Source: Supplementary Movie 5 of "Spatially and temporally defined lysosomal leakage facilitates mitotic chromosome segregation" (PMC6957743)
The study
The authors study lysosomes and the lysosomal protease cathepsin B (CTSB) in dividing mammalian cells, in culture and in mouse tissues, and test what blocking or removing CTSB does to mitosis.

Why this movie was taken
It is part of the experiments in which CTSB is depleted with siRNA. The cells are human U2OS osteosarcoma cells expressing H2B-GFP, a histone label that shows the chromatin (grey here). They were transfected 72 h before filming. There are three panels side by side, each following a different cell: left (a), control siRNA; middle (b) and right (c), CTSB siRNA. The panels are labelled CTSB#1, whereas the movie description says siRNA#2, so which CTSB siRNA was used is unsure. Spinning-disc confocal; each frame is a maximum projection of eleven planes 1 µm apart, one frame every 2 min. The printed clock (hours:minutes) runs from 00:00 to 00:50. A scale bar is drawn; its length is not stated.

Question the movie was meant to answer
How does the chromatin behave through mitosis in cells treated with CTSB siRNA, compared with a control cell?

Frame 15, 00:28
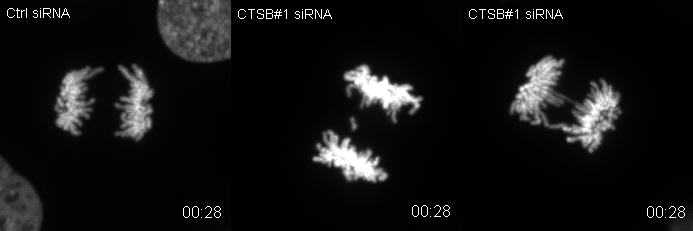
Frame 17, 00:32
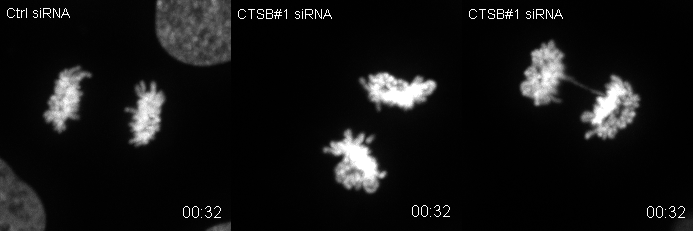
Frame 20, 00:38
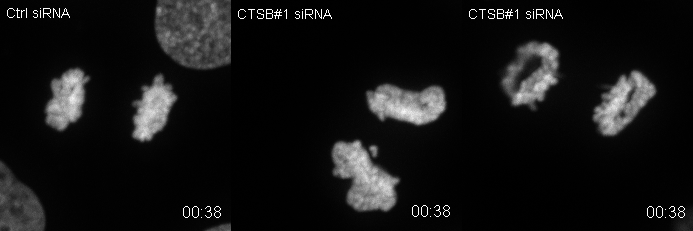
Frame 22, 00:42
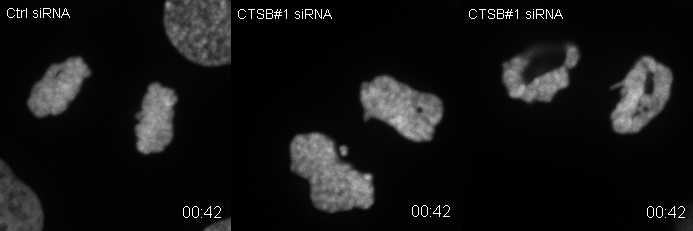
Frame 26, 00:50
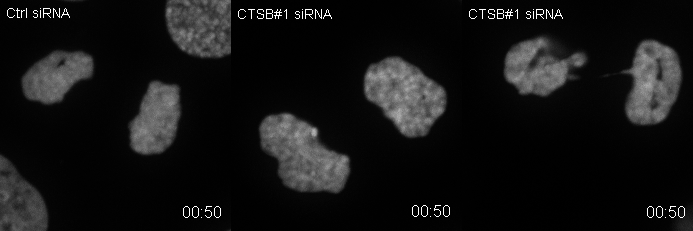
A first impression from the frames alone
A thin chromatin bridge, then a growing spike aimed at a stub on the sister. Seen: a thin straight strand joins the sets from 00:28 to 00:34, bows at 00:36 and is not visible at 00:38. A spike on one daughter appears at 00:40, lengthens, and points at a stub on the sister by 00:50. One daughter is partly out of the imaged planes from 00:38, so continuity is unproven. The control shows a clear gap throughout. Inference: one thread persists past nuclear reassembly, with its histone-rich visible part growing at one end. A broken bridge would more often be expected to recoil and be absorbed than to lengthen. This is the main segregation difference, but U2OS cells form bridges spontaneously.

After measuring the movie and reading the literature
Chromatin bridge leaves a lengthening, thinning spike
In one cell treated to lower cathepsin B, a chromatin thread joins the two separating chromosome sets, and afterwards a spike on one daughter nucleus gets longer and thinner without gaining histone signal, so it is being drawn out or tilting rather than growing.

What cannot be tested comes first: without a full-depth stack, a DNA or envelope marker or a midbody marker, this movie cannot say whether the thread broke, whether it is under tension, or whether CTSB matters. The case is one bridged cell, 1 of the 2 CTSB-siRNA cells shown.

Most of what the first reader saw is there. Chromatin links the daughters from 00:28 to 00:36, by two links at first and then one. The same detector finds no link in the control cell or in the other CTSB-siRNA cell. At 00:36 the thread is bent with a thin neck.

At 00:38 the link is gone, but the left daughter is leaving the imaged depth and blurred stumps show on both daughters. The spike is thus most simply the right-hand remnant of the bridge. The left stub shows only at 00:38 and 00:50, when more of that daughter is in view.

The spike is not growing. It goes from 19 to 29 pixels between 00:40 and 00:50, with a dip to 12 at 00:42. In 24 analysis settings its raw histone signal never rises and falls by 16-45%. I first found it constant, but that depended on dividing by mean nuclear intensity. A neck deepens along it, so that strict settings lose the far part in the last two frames.

This fits a thread being drawn out with its end still held, which I put at about 0.45. Against it: the gap at 00:50 has no signal above about 10% of the earlier neck, stub and spike line up only roughly, and length follows daughter separation only because both rise with time; frame-to-frame changes do not agree (r = -0.24). A free stump, or a spike tilting into the image plane, remains possible.

In the Ca-074-Me movie a freed strand shortens and thickens (1 of 1). None of three other movies shows a lengthening spike.

The source paper prints this cell, with an arrow on the bridge and the spike unmarked, and plots more bridges after CTSB siRNA, with some in controls. The passages I read do not discuss the spike. Uneven stretching, histone loss and remaining stubs are known from Umbreit et al.; gaps and retraction in mitotic bridges are known too. What is left is one example of a lengthening remnant, of low interest.

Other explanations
Broken near 00:36-00:38, with a free stump turned or smoothed by the spreading nucleus (~0.3). For: neck at frame 19, loss of the link, empty gap, falling signal. Against: lengthening and necking instead of recoil; the loss itself is unreliable because of focus.
Tilt of a fixed-length spike into the image plane (~0.2). For: blurred in frame 20, dip with changed direction in frame 22, no link to separation after detrending. Against: a new neck appears while the right nucleus stays equally sharp. Projections cannot exclude it.
Growth of the histone-rich part (<0.05): signal rises by no more than 1% in 24 of 24 settings under any normalisation.
Unrelated nuclear protrusion (<0.05): it sits where the bridge was attached and a stump is there at 00:38.
Effect specific to CTSB: cannot be judged from 1 cell; controls also make bridges in the paper's counts.

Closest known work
Nearest: PMC7347108 (Umbreit et al. 2020; passages read). Same: bridges stretch unevenly, the taut part stretches while the slack part retracts, stretched bridges lose histones, stubs remain. Differs: induced bridges, GFP-BAF, interphase; here H2B only, in a CTSB-siRNA cell within ~24 min of anaphase.
PMC8505897 (passages read): gaps in mitotic bridges, often with break markers; ends retract in U2OS RFP-H2B. Differs: here the remnant lengthens.
PMC12528419 (passages read): bridged daughter nuclei under tension; stretched and loose bridges.
PMC2851613 (passages read): bridges give micronuclei and nuclear buds in HeLa H2B-GFP.
PMC9700735 (abstract only): PICH remodels nucleosomes under tension.
PMC6957743 (source, passages read): reports the bridge in this cell.
Left as new: one example of a bridge remnant that lengthens without gaining histone signal.

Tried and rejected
Growth of the spike: rejected. My first statement that spike signal is constant within 4%: withdrawn, because it held only when divided by mean nuclear intensity at one setting. My first use of the correlation with daughter separation as support: withdrawn after detrending. Loss at 00:38 as a break: not accepted, because left-daughter signal fell by about a quarter and the stumps were blurred. A faint strand in frames 20-26: nothing beyond a weak line in frame 20 (4.1, may include the left stump); the injection check was made in frame 26 only. A wide-angle gap search was spoiled by glow and not used. Repeated frames: none. Saturation: bodies reach 255 in some frames, the strand does not.

